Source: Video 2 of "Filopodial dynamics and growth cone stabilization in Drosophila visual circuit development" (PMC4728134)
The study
The authors culture Drosophila pupal eye-brain complexes in a sealed imaging chamber and use two-photon microscopy to follow the axon endings (growth cones) of R7 photoreceptors and their thin protrusions (filopodia) in the medulla, a visual neuropil of the brain.

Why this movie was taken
It is part of the long-term description of R7 growth cones, with no mutation under test. All photoreceptors carry membrane-tagged myr-tdTomato (probably the red signal); about 10% of R7 cells carry membrane-tagged CD4-tdGFP (green), labelled by MARCM with GMR-FLP. Three live sessions, one stack every 30 min, are shown: from P + 22% (21 h), P + 42% (19 h) and P + 55% (15 h), where P + % is the percentage of pupal development. The file opens with a title card and many frames are repeats; some views may show green only. The scale is not stated.

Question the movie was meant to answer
What do the shape of R7 growth cones and the number, length and form of their filopodia look like over pupal development, and do they change within or between sessions?

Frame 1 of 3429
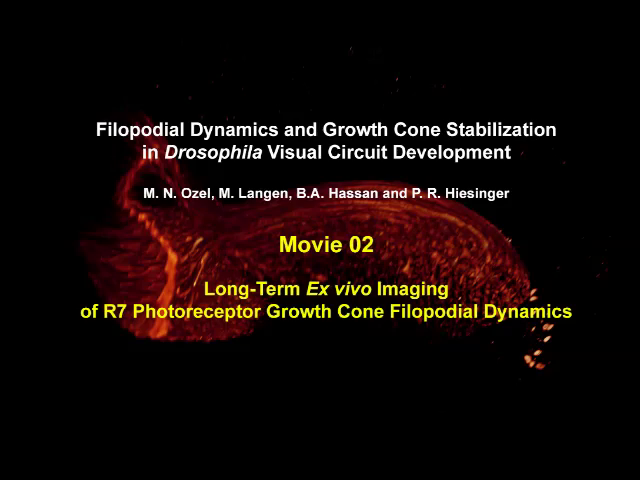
The system is the fly's eye-to-brain wiring. Each ommatidium of the compound eye holds eight photoreceptors: R1-R6 end in the lamina, while R7 and R8 send axons further, into the medulla. There each R7 axon stops in its own column and ends in a growth cone, an expanded tip that extends filopodia, thin protrusions built on actin bundles that lengthen and retract as they sample neighbouring membranes. In other work, R7 terminals reach their target region early in pupal life and later form synapses with medulla neurons; R7 itself detects UV light.

Membrane-tagged tdTomato outlines all photoreceptors, and CD4-tdGFP fills the surface of only about one R7 in ten, so a single cone's filopodia can be separated from those of its neighbours. Sessions starting at P + 22%, 42% and 55% will test whether cone shape and filopodial number, length and form change as the terminals mature. With stacks 30 min apart, filopodia that come and go faster than that will be missed.

No growth cone is being followed yet. Behind the title, a still view shows bundled fibres and a dense, bright band, probably photoreceptor axons and a layer of their endings, but it carries no stage and resolves no filopodia.

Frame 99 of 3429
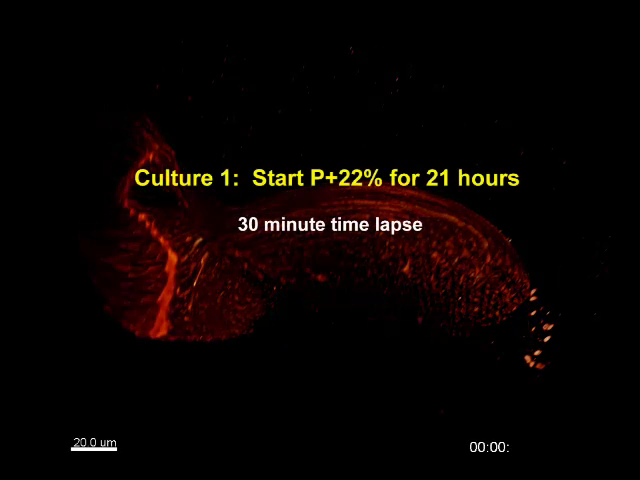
No growth cone has changed yet. The same still view of the pathway persists while the first session, starting at P + 22%, is announced with its clock at zero, so the changes in brightness are editing rather than biology.

Briefly unobscured, the tissue shows more of the route the axons take. Photoreceptor fibres seem to converge on the dense band, probably the lamina plexus where R1-R6 growth cones crowd together. Longer bundles continue past it, sweep along a curved neuropil and give way to regularly spaced rows of spots, probably R7 and R8 axons entering the medulla column by column. That regularity would fit a retina-to-brain map already laid down, leaving local contacts to be refined. The isolated bright ovals beyond the array can't be identified here.

In other work, R7 endings at this stage are already in the medulla, well before synapses form, so this session should capture the early, exploratory cone.

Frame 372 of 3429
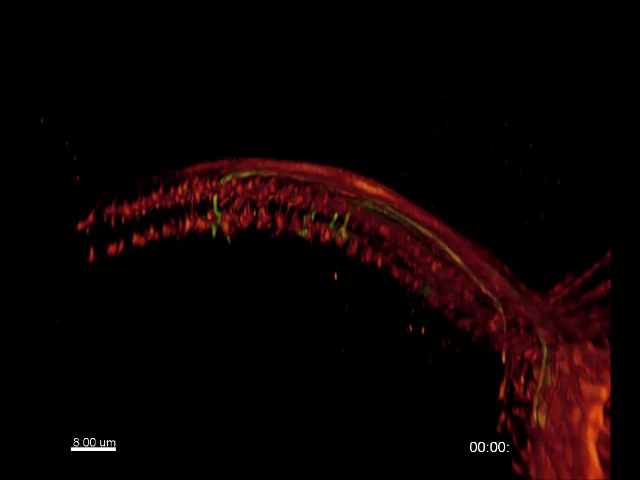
No growth cone has moved yet: the clock still reads zero while one time point is turned and cut open, so this is the starting architecture near P + 22%. The on-screen labels confirm the dense band as lamina and the curved neuropil as medulla.

Photoreceptor axons fan over the medulla as near-parallel fibres, then turn inward. In section, their myr-tdTomato endings form two tiers several micrometres apart, probably R8 growth cones in the outer row and R7 in the inner. In other work, R7 and R8 endings are drawn apart as lamina neuron growth cones and other processes grow between them.

CD4-tdGFP now picks out a few R7 axons, which run along the surface. Labelled stretches cross the gap to the inner row, where some end in slender tips, possibly filopodia reaching just past it. R7 cells therefore already occupy a distinct layer, though individual filopodia cannot yet be counted.

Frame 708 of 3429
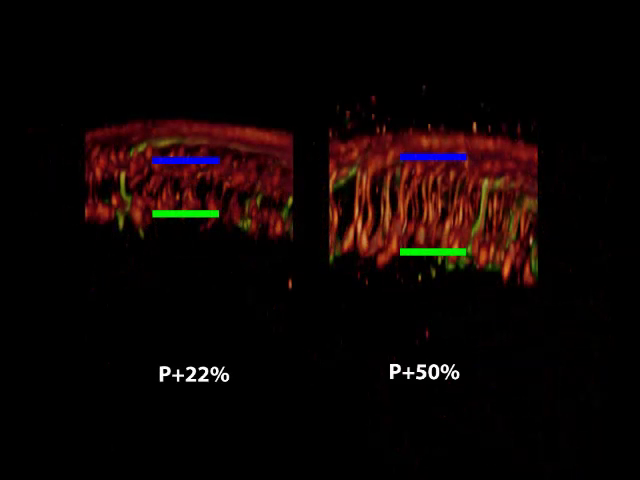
The medulla thickens between its photoreceptor layers, carrying R7 endings away from R8's temporary layer. The on-screen labels confirm the earlier identification of the two tiers. Little changes in the first hour; by 7.5 h the myr-tdTomato axon shafts spanning the gap stand out, and by 14-21.5 h they form long, parallel columns. Allowing for a slightly closer view at the end, the side-by-side comparison (P + 22% versus 50%) puts the gap at about 7 and 11 µm, roughly a 1.6-fold rise.

R7 endings stay in one coherent inner row throughout, so no cone visibly leaves its layer to find a new one. Probably the cones hold on to their neighbours while processes of other neurons grow in between and the axons lengthen to match; in other work R7 endings are thought to be displaced passively as the medulla grows [PMC4846375]. Active R7 advance could look similar here, as those neurons are unlabelled.

From about 8.5 h CD4-tdGFP appears in one thick axon ending near the lamina side, and by 10.5-14 h in a second; both stay bright. These may be younger R7 cells accumulating the marker, though the shifting section could also expose them. Single filopodia remain unresolved.

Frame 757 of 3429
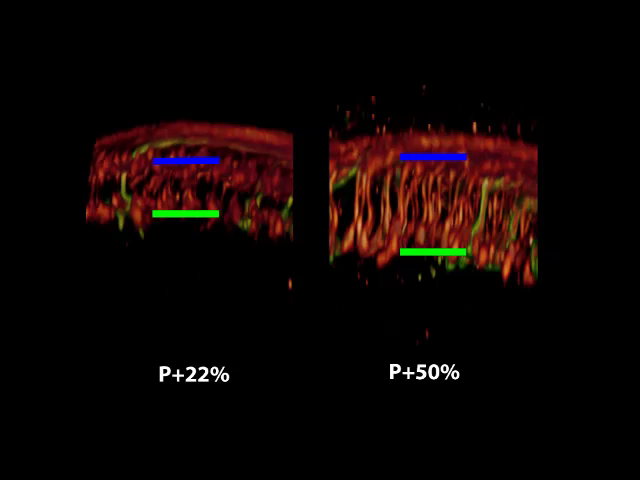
Neither the medulla nor its R7 endings changed here: both tissue blocks are held time points, and the P + 22% one has only begun to turn, so its altered left edge is viewpoint rather than growth.

The held comparison does show how the extra depth is accommodated. At P + 22% the photoreceptor axons cross the gap as short, crowded stretches, whereas at P + 50% they are long and mostly parallel, still ending in a single inner row. A CD4-tdGFP-labelled R7 axon spans most of the deeper gap as one continuous shaft. Such order fits axons lengthening together while each ending keeps its column and layer, perhaps drawn out as the neuropil between them fills with unlabelled processes.

The P + 50% block is this culture's own last time point, 21.5 h, so the two blocks are the same brain. At the usual pace of about 1% per hour that would be only the low forties, so the stage label is less certain than the elapsed time. Filopodia remain unresolved.

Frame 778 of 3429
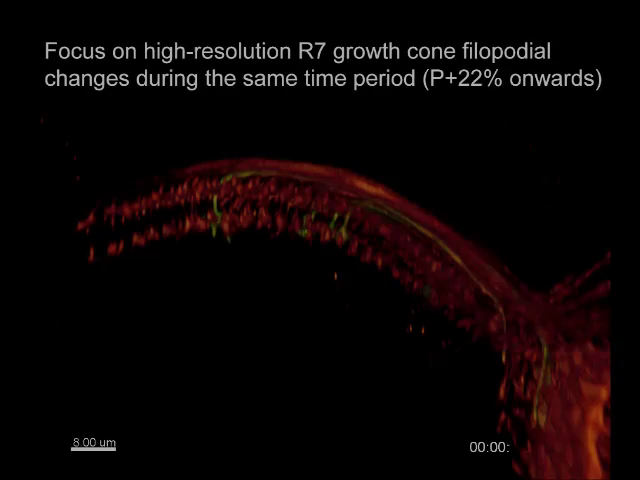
The medulla and its R7 cells have not developed further. The account returns to time zero near P + 22%, this time to follow R7 filopodia over the same period, so the shallower gap is the starting state and not a collapse of the depth gained.

This wider section shows how the axons supply that map. CD4-tdGFP-labelled R7 axons run for tens of micrometres along the medulla surface, and at least one labelled stretch turns inward to span the R8-R7 gap. The two myr-tdTomato tiers are cleanly split, by about 6 µm, at the edge farthest from the lamina, but blur together toward it. That could reflect age: in other work photoreceptor axons arrive in sequence, so columns near the lamina may be younger and less separated. An oblique cut there could look the same.

A few labelled endings carry short, slender tips at or just beyond the R7 row, but it is still too coarse here to count filopodia.

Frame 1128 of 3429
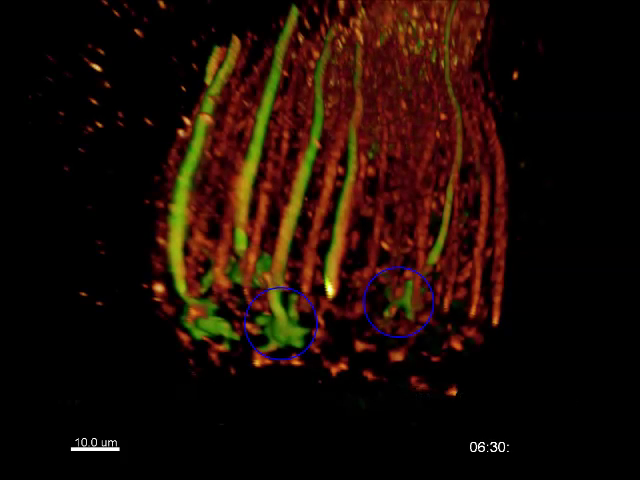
R7 endings are now clearly expanded, exploratory growth cones. With myr-tdTomato hidden, CD4-tdGFP shows several at time zero as flattened swellings, each bearing a few short filopodia a few micrometres long, so the cones had already spread near P + 22%. This resolves the filopodia that earlier views could not.

By 5.5 h the cones look broader and more star-shaped, with processes pointing several ways. Radial outgrowth, probably driven by local actin assembly, would let a cone sample surrounding membranes while its shaft stays in place. Marker level confounds some of this gain: a barely visible thin axon and its faint ending become a bright shaft and cone, and another thin axon brightens too. That supports the earlier idea of younger R7 cells accumulating CD4-tdGFP, probably as residual GAL80 fades.

At 6.5 h, two circled cones lie among the myr-tdTomato endings, within reach of neighbours. The blunt, cone-less axon is probably cut by the imaged volume.

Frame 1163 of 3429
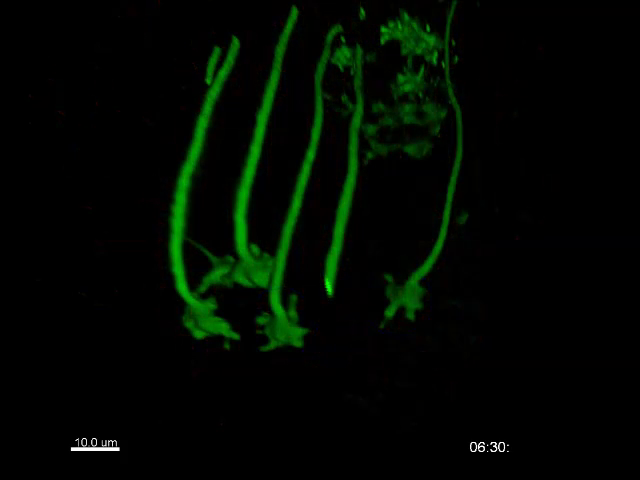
The R7 cells did not change: the clock holds at 6.5 h, and hiding myr-tdTomato simply uncovers CD4-tdGFP membrane that the other photoreceptors had covered. The thin axon now runs unbroken into its star-shaped ending, so even this slender, probably younger R7 cell has a fully spread growth cone.

Its cone is about 8 µm across and its thicker neighbour's about 10 µm, short filopodia included, wider than the roughly 4-6 µm between adjacent photoreceptor axons in this projection. R7 cones could therefore touch adjacent columns' endings while each shaft stays in its own.

Filopodial form also varies. Most are short and stubby, but one hair-thin process several micrometres long rises from a deeper cone back toward a neighbouring labelled shaft, so sampling is not confined to the R7 layer; overlap in depth leaves actual contact unproven. The blunt axon still lacks a cone, as expected if the imaged volume cuts it. The mottled signal nearer the lamina can't be assigned to a cell type.

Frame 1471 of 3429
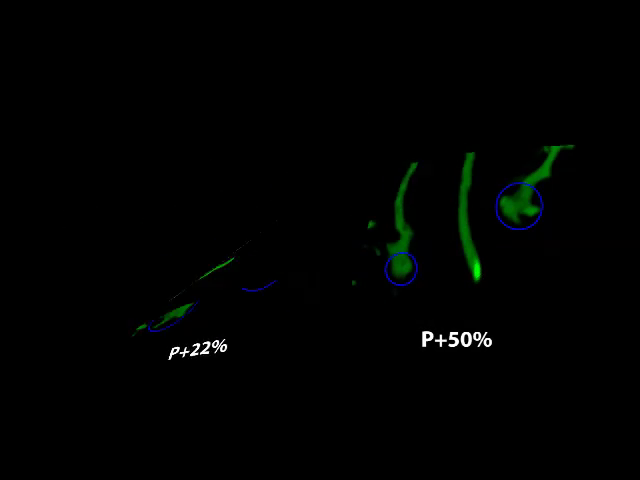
R7 growth cones pass from exploration to consolidation, but one searches farthest just before it compacts. The two followed cones are still spiky at 10.5 h. From 15 to 17 h one sends out a branched process reaching about 8 µm from its edge, longer than its earlier filopodia. It then shortens; at 20 h only a hair-thin strand is left, and by 21 h the cone is a smooth knob about 5 µm across. The other stays lobed, with only blunt projections, so compaction is uneven and the followed cone's main loss takes only a few hours. The captions place this pruning after P + 40%.

Actin bundles probably disassemble faster than new ones form, as contacts stabilise and searching becomes less useful; 30-min sampling cannot separate faster retraction from fewer initiations. Marker loss is an unlikely sole cause, since the formerly thin axon thickens and brightens while its cone loses its spikes. Some detached pieces beside the long process may belong to a neighbouring cone cut by the imaged volume.

Thin axons with spread endings also appear at a shallower level, possibly younger photoreceptors. The authors label this 21 h end point P + 50%; their “P + 22%” panel, however, reuses the 6.5 h cones.

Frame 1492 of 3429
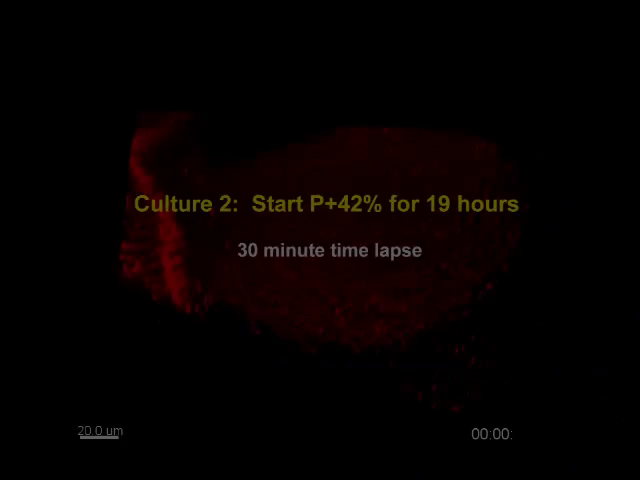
No growth cone has advanced or retracted here: the account moves to a second culture, at its zero time near P + 42%, so differences from the compact P + 50% cones are not changes in the same cells.

In this brain the photoreceptor map is already in place. Membrane-tagged myr-tdTomato marks a dense band, probably the lamina, beside a broad, finely speckled field about 170 µm across, probably medulla with many R7 and R8 axons or endings. The image is still faint, and neither separate R7 and R8 tiers nor CD4-tdGFP-labelled R7 cones can be made out.

The new start overlaps the late part of the first session, where R7 cones lost their filopodia. If cones here also begin with filopodia and then compact, pruning would look like a developmental step; cones already compact would fit pruning before this stage. Cones that stay spiky well past P + 50% would suggest that timing varies between brains or is affected by culture.

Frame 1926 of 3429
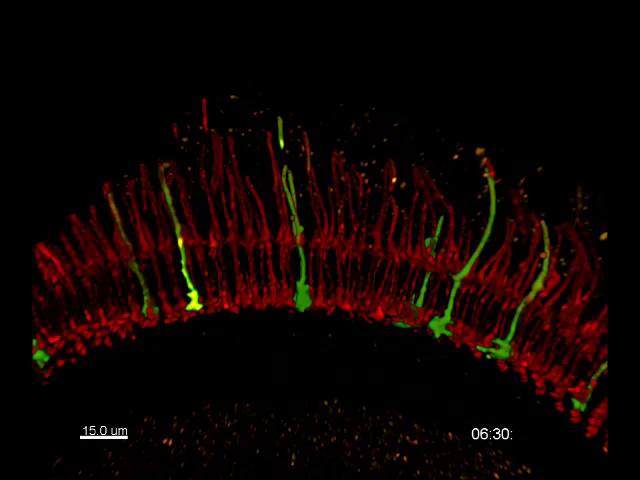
R7 growth cones are caught partway through compaction, supporting the earlier idea that pruning is developmental. At P + 42% CD4-tdGFP shows one spread cone, about 9-10 µm wide with side filopodia, and a rounded one next along the labelled row. Within an hour the spread cone has drawn in to about 6-7 µm, and by 6.5 h it is about 5-6 µm with blunt corners, probably because retracting actin protrusions outpaced new ones. Farther along, a cone that began rounded puts out several projections by 6.5 h, so compaction is neither synchronous nor one-way. The shrunken cell also steadily gains myr-tdTomato signal while the surrounding fibres do not, perhaps through overlap or stress, so its change alone is weak evidence.

The medulla is already deep here: R7 endings form a regular lattice about 18 µm below R8's temporary layer, and about 20-21 µm at 6.5 h. That modest gain comes without visible displacement of R7 endings from their row. The captions say all six adult layers form in these 7 h, but these markers show only the R7 and R8 tiers. The first culture reached only about 11 µm at its labelled P + 50%, so medulla expansion may lag in long culture, although stage labelling, section angle or brain differences could contribute.

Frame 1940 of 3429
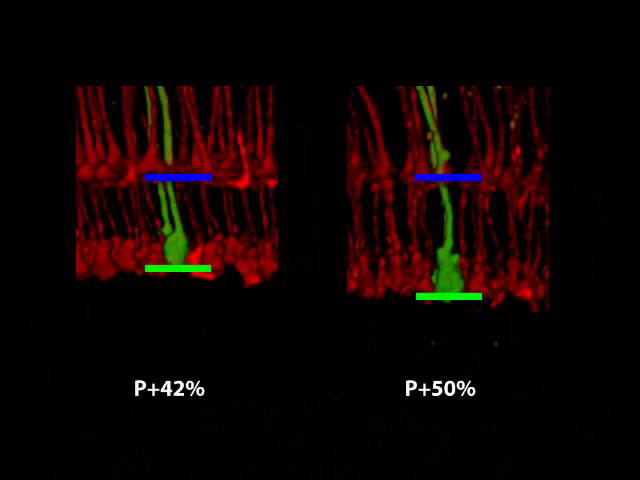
No further time has passed: the panels set the same P + 42% start beside the 6.5 h view, labelled P + 50%, at equal magnification. Between the authors' marks the R8-R7 gap goes from about 16 to 21 µm, about 30% deeper. The bare R7 shaft and the cone both lengthen, so the axon probably adds membrane along its length as unlabelled processes fill the intervening neuropil, while the ending stays in its row.

The featured CD4-tdGFP cone, probably the same cell at both stages, goes from a smooth oval to a taller ending with uneven shoulders and no long filopodia. Losing filopodia therefore need not mean shrinking: this cone enlarges, perhaps beginning to become a columnar terminal. Its myr-tdTomato neighbours also go from packed, rounded lobes to slimmer, more separate endings.

R8's layer looks thinner and less continuous, possibly an early sign of R8 remodelling, though section depth could do this. In other work R8 cones send one thin filopodium deeper at about 48-50 h and then shrink in the temporary layer [PMC3398394]. The second labelled strand below it at P + 42% is no longer distinct, so its identity stays open.

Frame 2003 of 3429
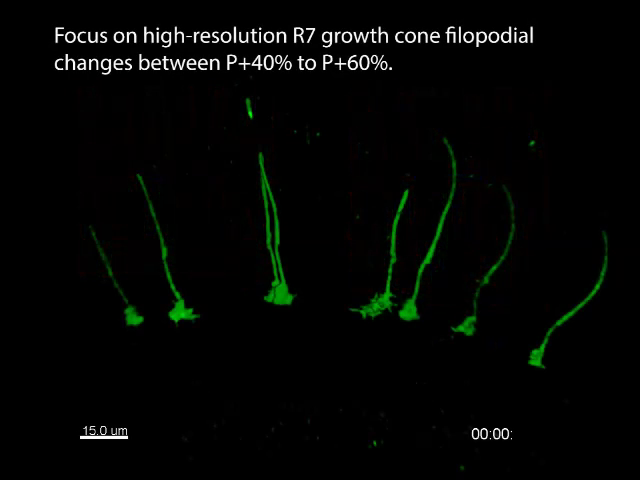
The R7 cells have not developed further. The account returns to time zero, probably near P + 42% in the same brain, now with CD4-tdGFP alone, so the spiky cones are a starting state and not regrowth after P + 50%.

Uncovered, the R7 endings line up along one curved layer yet differ widely in form. One cone is a brush of filopodia about 13 µm across; it was largely hidden behind myr-tdTomato membrane before, and is not the spread cone that later shrank, which lies two labelled axon groups away with a few side spikes. The brush's rounded neighbour, only about 6 µm wide, has almost none. Other cones carry a few short spikes, many pointing sideways within the layer, where they could touch adjacent columns. Cells sharing a layer therefore differ in how far they have compacted, perhaps because of their age or local contacts.

The paired strands probably include the featured P + 42% cone. Its second strand reaches a small ending beside it, suggesting a second axon or a branch, and its broader base shows that “smooth oval” was too simple.

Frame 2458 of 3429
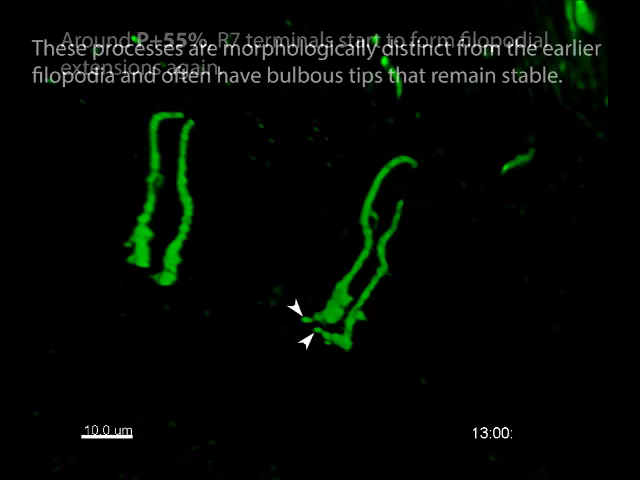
R7 terminals move from pruning exploratory filopodia to forming a second, different kind of process. Near P + 42%, two neighbouring cones bristle with slender filopodia, while the other pair, which the authors mark as already pruned, has few. The bristles thin within 1.5 h, but the loss is not smooth: one cone pushes out side processes again at 2.5 h and 5.5-6.5 h. By 8 h (captioned P + 50%) the endings are mostly smooth and stretching along their axons, so membrane is probably shifting from lateral searching into a columnar terminal. Short processes return from 8.5 h. Small beads show at one tip by 10.5 h and at its neighbour at 11.5 h, and at 13 h, around P + 55%, both terminals bear a small bulb about 2 µm away, probably joined by a neck too thin to resolve. The other pair compacts without such clear bulbs, so onset varies.

In later work, bulb-tipped filopodia are treated as the synapse-forming ones of R7 [PMC7067798], and stabilising contact with a partner could keep them; partners are unlabelled here. One shaft also swells from about 0.5-1.5 h to some 5 µm wide by 6.5 h, narrows to a thin side process by 9-11 h and is slim again at 13 h, perhaps local remodelling.

The paired strands left open earlier are probably two R7 axons, since each has its own ending.

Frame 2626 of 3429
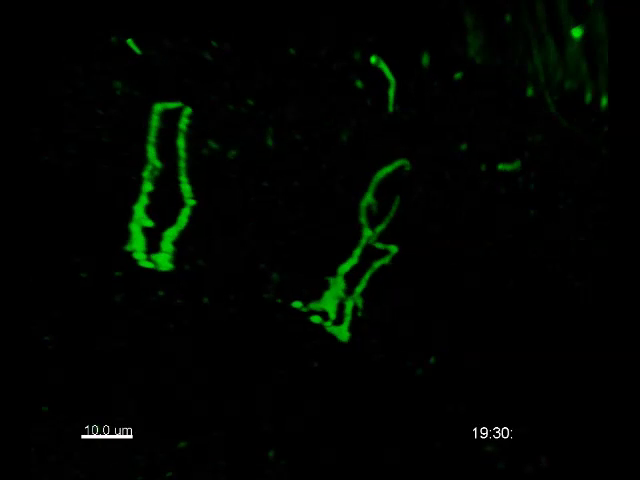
The two R7 terminals now hold on to a few bulb-tipped filopodia while thinner ones come and go. Each keeps a bulb on the same side at nearly every half-hour view from 13 to 19.5 h, which supplies the persistence that one time point could not. The 13.5 h view shows short processes linking the bulbs to their terminals, supporting the thin-neck reading. One bulb rounds up to about 2 µm by 14 h and stays that size; the other terminal briefly has two in line at 17.5-18 h. In contrast, one terminal's deep end carries thin, bulb-free spikes at 14-15.5 h and again around 18 h, with none left at 19.5 h. Adhesion to a partner membrane, perhaps with early synaptic proteins recruited to the tip, could stabilise the bulbs, but partners and synapses are unlabelled. In later work R7 terminals keep only one or two bulb-tipped filopodia at a time [PMC7067798], as here.

The other pair gains flattened pieces at the terminal base, which nearly bridge the two endings by 19.5 h; these could be small processes or gaps between optical sections.

One bulb-bearing cell's shaft bends into a sharp elbow while its ending stays put, possibly because surrounding neuropil pushes it or the cultured tissue distorts. Its upper part now overlaps its neighbour's shaft, though contact is unproven.

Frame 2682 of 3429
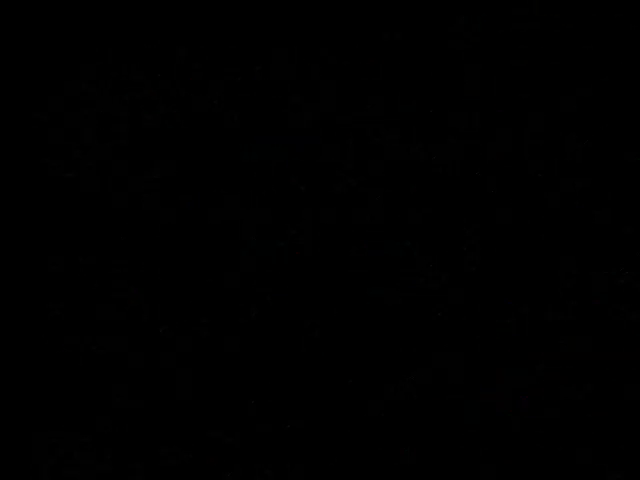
The R7 terminals did not change: the culture is held at its last time point, 19.5 h, with the bulbs still beside two of the terminals, and the view then goes black. The loss of CD4-tdGFP signal is therefore an editing break between sessions, not axon degeneration or loss of the marker.

The second session thus ends with smooth, columnar R7 terminals, at least two of which keep a few bulb-tipped processes. By the authors' captions, development ran at about 1% per hour, so this end point is probably near P + 61%.

If the session from P + 55% comes next, it should start at about the stage when bulbs appeared here, around 13 h. Finding bulbs there at the start would suggest they are a normal developmental step, since those R7 cells would have matured longer in the pupa. Their absence would point to variation between cells or an effect of long culture.

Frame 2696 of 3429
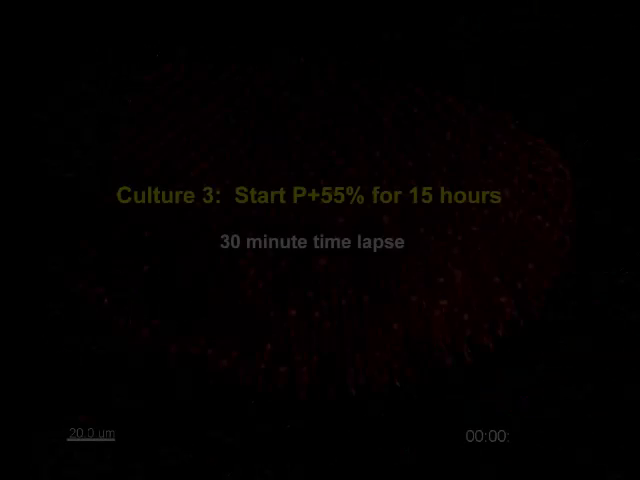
No R7 terminal has changed with time here: the account moves to a third culture, at its zero time near P + 55%, so any difference from the terminals seen at 19.5 h is between brains, not growth or loss in the same cells.

In this brain the photoreceptor array is well established. Membrane-tagged myr-tdTomato marks a domed field about 200 µm across, probably the medulla, made of regularly spaced specks that run together into near-parallel lines along one margin, probably R7 and R8 axons and swellings along them. No CD4-tdGFP-labelled R7 cell can be told apart.

The view is still fading in, so the faint signal says nothing about marker level, and the R8-R7 gap and the bulb-tipped filopodia predicted for this starting stage cannot yet be judged.

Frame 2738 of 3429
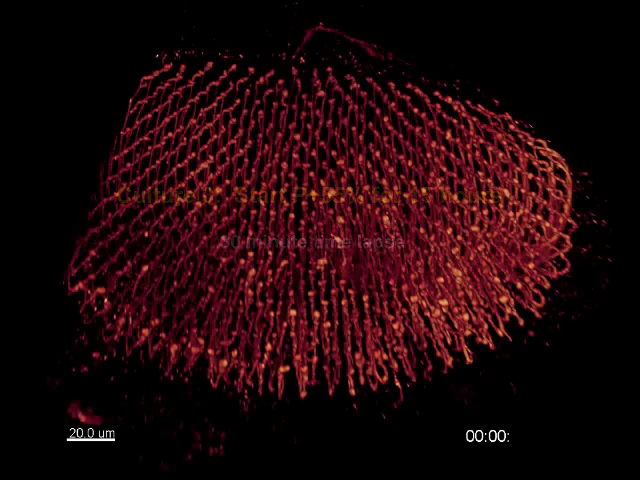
The R7 and R8 axons have not changed: the clock still reads zero, near P + 55%, and the stronger signal comes from the display, not from added marker. It does show how orderly this brain's map is. Across a field about 200 µm wide, photoreceptor axons form near-parallel rows roughly 6 µm apart, with few obvious gaps or crossings. At this stage the terminals are therefore probably refining contacts within assigned columns.

Many shafts carry a rounded swelling about 2-3 µm wide partway along and run on to a slimmer deep end. The swellings are probably R8 endings in their temporary layer, with R7 continuing below, though varicosities could look similar. At the curved margin, axons bend like hairpins, probably where they turn from the surface into the medulla.

Many of the specks seen as the view faded in are these swellings. CD4-tdGFP-labelled R7 cells still cannot be told apart, and bulb-tipped filopodia remain unresolved.

